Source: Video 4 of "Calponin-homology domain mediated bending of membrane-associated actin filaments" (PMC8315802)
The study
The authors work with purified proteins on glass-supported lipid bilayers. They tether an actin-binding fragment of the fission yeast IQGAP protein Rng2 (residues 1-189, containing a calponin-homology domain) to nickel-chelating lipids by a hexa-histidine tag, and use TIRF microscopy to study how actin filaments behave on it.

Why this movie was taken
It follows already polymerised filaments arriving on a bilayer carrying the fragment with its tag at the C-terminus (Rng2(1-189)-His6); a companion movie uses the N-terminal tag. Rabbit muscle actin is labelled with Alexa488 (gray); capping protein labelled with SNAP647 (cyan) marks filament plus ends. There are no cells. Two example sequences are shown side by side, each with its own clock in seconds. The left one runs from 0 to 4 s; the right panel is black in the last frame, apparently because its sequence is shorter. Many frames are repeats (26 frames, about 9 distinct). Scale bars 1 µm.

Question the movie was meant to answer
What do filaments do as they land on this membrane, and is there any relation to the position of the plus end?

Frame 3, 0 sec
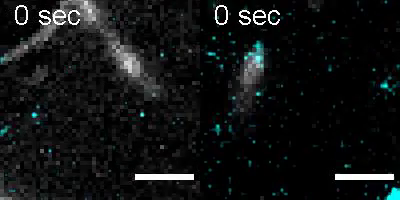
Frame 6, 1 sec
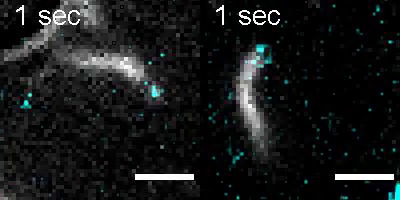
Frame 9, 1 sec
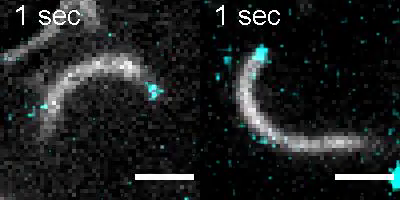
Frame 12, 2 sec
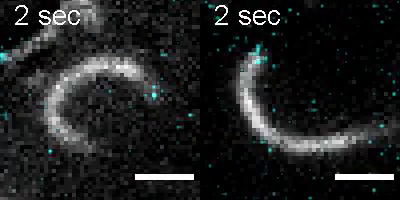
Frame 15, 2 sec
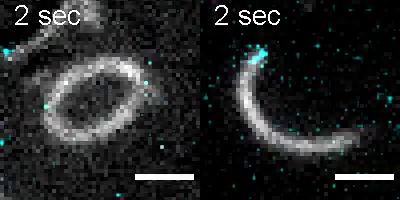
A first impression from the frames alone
Both filaments curl in the same sense relative to the plus end. Seen: with capping protein at one end, both paths turn counterclockwise from that end, one through about 150 degrees and the other to a closed ring. Known: filaments have a helical handedness and polarity, so a planar bend with fixed sense is possible only if the tether reads that structure. Inference: asymmetric Rng2 binding on the helix, confined to one surface, converts twist strain into in-plane bending. Two selected examples agree by chance half the time, so this movie alone does not prove the rule, although published descriptions of this system report one consistent direction.

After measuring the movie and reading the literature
Membrane-bound actin filaments curl one fixed way
When actin filaments settle on a membrane coated with a piece of the yeast protein Rng2, both filaments in this movie curl counterclockwise when traced from the labelled plus end, a rule the source paper already reports for 14 of 14 filaments.

What is untested comes first: nothing in these movies shows why the filaments bend, and no large blind count of capped filaments could be made from them.

An actin filament has two different ends and a helical twist, so a protein gripping one side could bend it always the same way. The first reader saw both filaments here curl counterclockwise from the end marked by capping protein. That is in the pixels, 2 of 2. The left turns 128 and then 206 degrees before closing into a ring; the right turns 65, 137, 156 and 148 degrees. Shifting the tracing points never reversed the sign in those frames. Against this, the first traced frame of each filament is too short or straight to decide, and the left cap is convincing mainly at frame 9: it barely matches the brightest background spots at frames 6 and 12 and is lost when the ring closes. Most frames are repeats.

One other movie has a labelled end. Its single filament, on the protein tagged at the opposite terminus, also curls counterclockwise, but a crossing filament blurs the path and the measured turn falls from 177 to 100 degrees. The total is 3 of 3 capped filaments, probably all within the paper's own 14 of 14.

One unlabelled filament in Video 5 settles outward in both directions from its middle. If settling direction set the turn, its arms should form an S. Its contour turns one way overall, 247 degrees net by 4 s, with a reversed stretch of about 50 degrees. The rule can therefore be broken locally, and this single case weakens the settling-direction rival without excluding it.

The interpretation is partly supported. Bend sense tied to polarity is supported by the counts. Twist strain as the converter is untested. The authors say the mechanism is unknown and suggest asymmetric binding with kinks in one direction. Another study found that the fragment tightens the actin helix by about 5%, with kinks and some local untwisting. Ezrin and alpha-actinin tethers bend filaments less, but their bend sense was not scored.

The observation is not new. The paper states the rule in its text and cites this movie, counts it in Figure 3B, appears to show this left filament in Figure 3A, and draws it on eight more panels. A review repeats it. Fourteen unmasked filaments leave room for up to about 19% exceptions, and the file cannot reveal mirroring.

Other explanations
Chance: two clips agree half the time, three a quarter of the time, so the movies alone do not exclude it. The paper's 14/14 does, if those were not selected; scoring was unmasked and limited to clearly labelled filaments. About 0.03.
Direction of settling or flow sets the turn: one filament in Video 5 speaks against. In unlabelled Video 2 the first visible arm extends clockwise and in Video 6 left counterclockwise (by eye), so settling direction does not give one fixed sense. No capped filament was seen settling from its minus end, so the decisive test is missing. About 0.05.
False or minus-end cap: right filament well excluded; left rests mainly on frame 9. About 0.05.
Mirroring by the optics: cannot be judged from the file; it would reverse the absolute sense, not the agreement.
Generic bending by any tether: alpha-actinin and ezrin fragments give lower curvature, and formin-grown filaments on ezrin stay nearly straight; neither scores bend sense.

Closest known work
PMC8315802 (source, opened): the same observation in the same movie, counted 14/14, with the asymmetric-binding suggestion. Nothing in the observation is left as new; only the untested twist-strain link goes beyond it.
PMC10111394 (review, opened): restates that the Rng2 CH domain consistently bends filaments anti-clockwise and relates it to chirality.
PMC9610768 (opened): Rng2CHD overtwists and kinks actin, and cites the ring result; in the passages read it does not measure bend handedness.
PMC12867714 and PMC10374968 (search openings only): some myosins drive actin on circular paths of fixed sense; differs in being motor-driven.

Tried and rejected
Automatic skeleton tracing failed at left frame 6 (-59 deg) and was replaced by waypoint tracing with jitter. Videos 1, 2 and 6 were viewed but not scored, having no polarity label. In Video 5 the left filament's traced length goes from 3.0 um at 4 s to 5.7 um at 9 s, about 0.5 um/s; this seems too fast for formin growth at 4 uM actin (recalled rate, unchecked). So neither end of a Video 5 filament was taken as the plus end, and those contours are not counted towards the polarity rule.

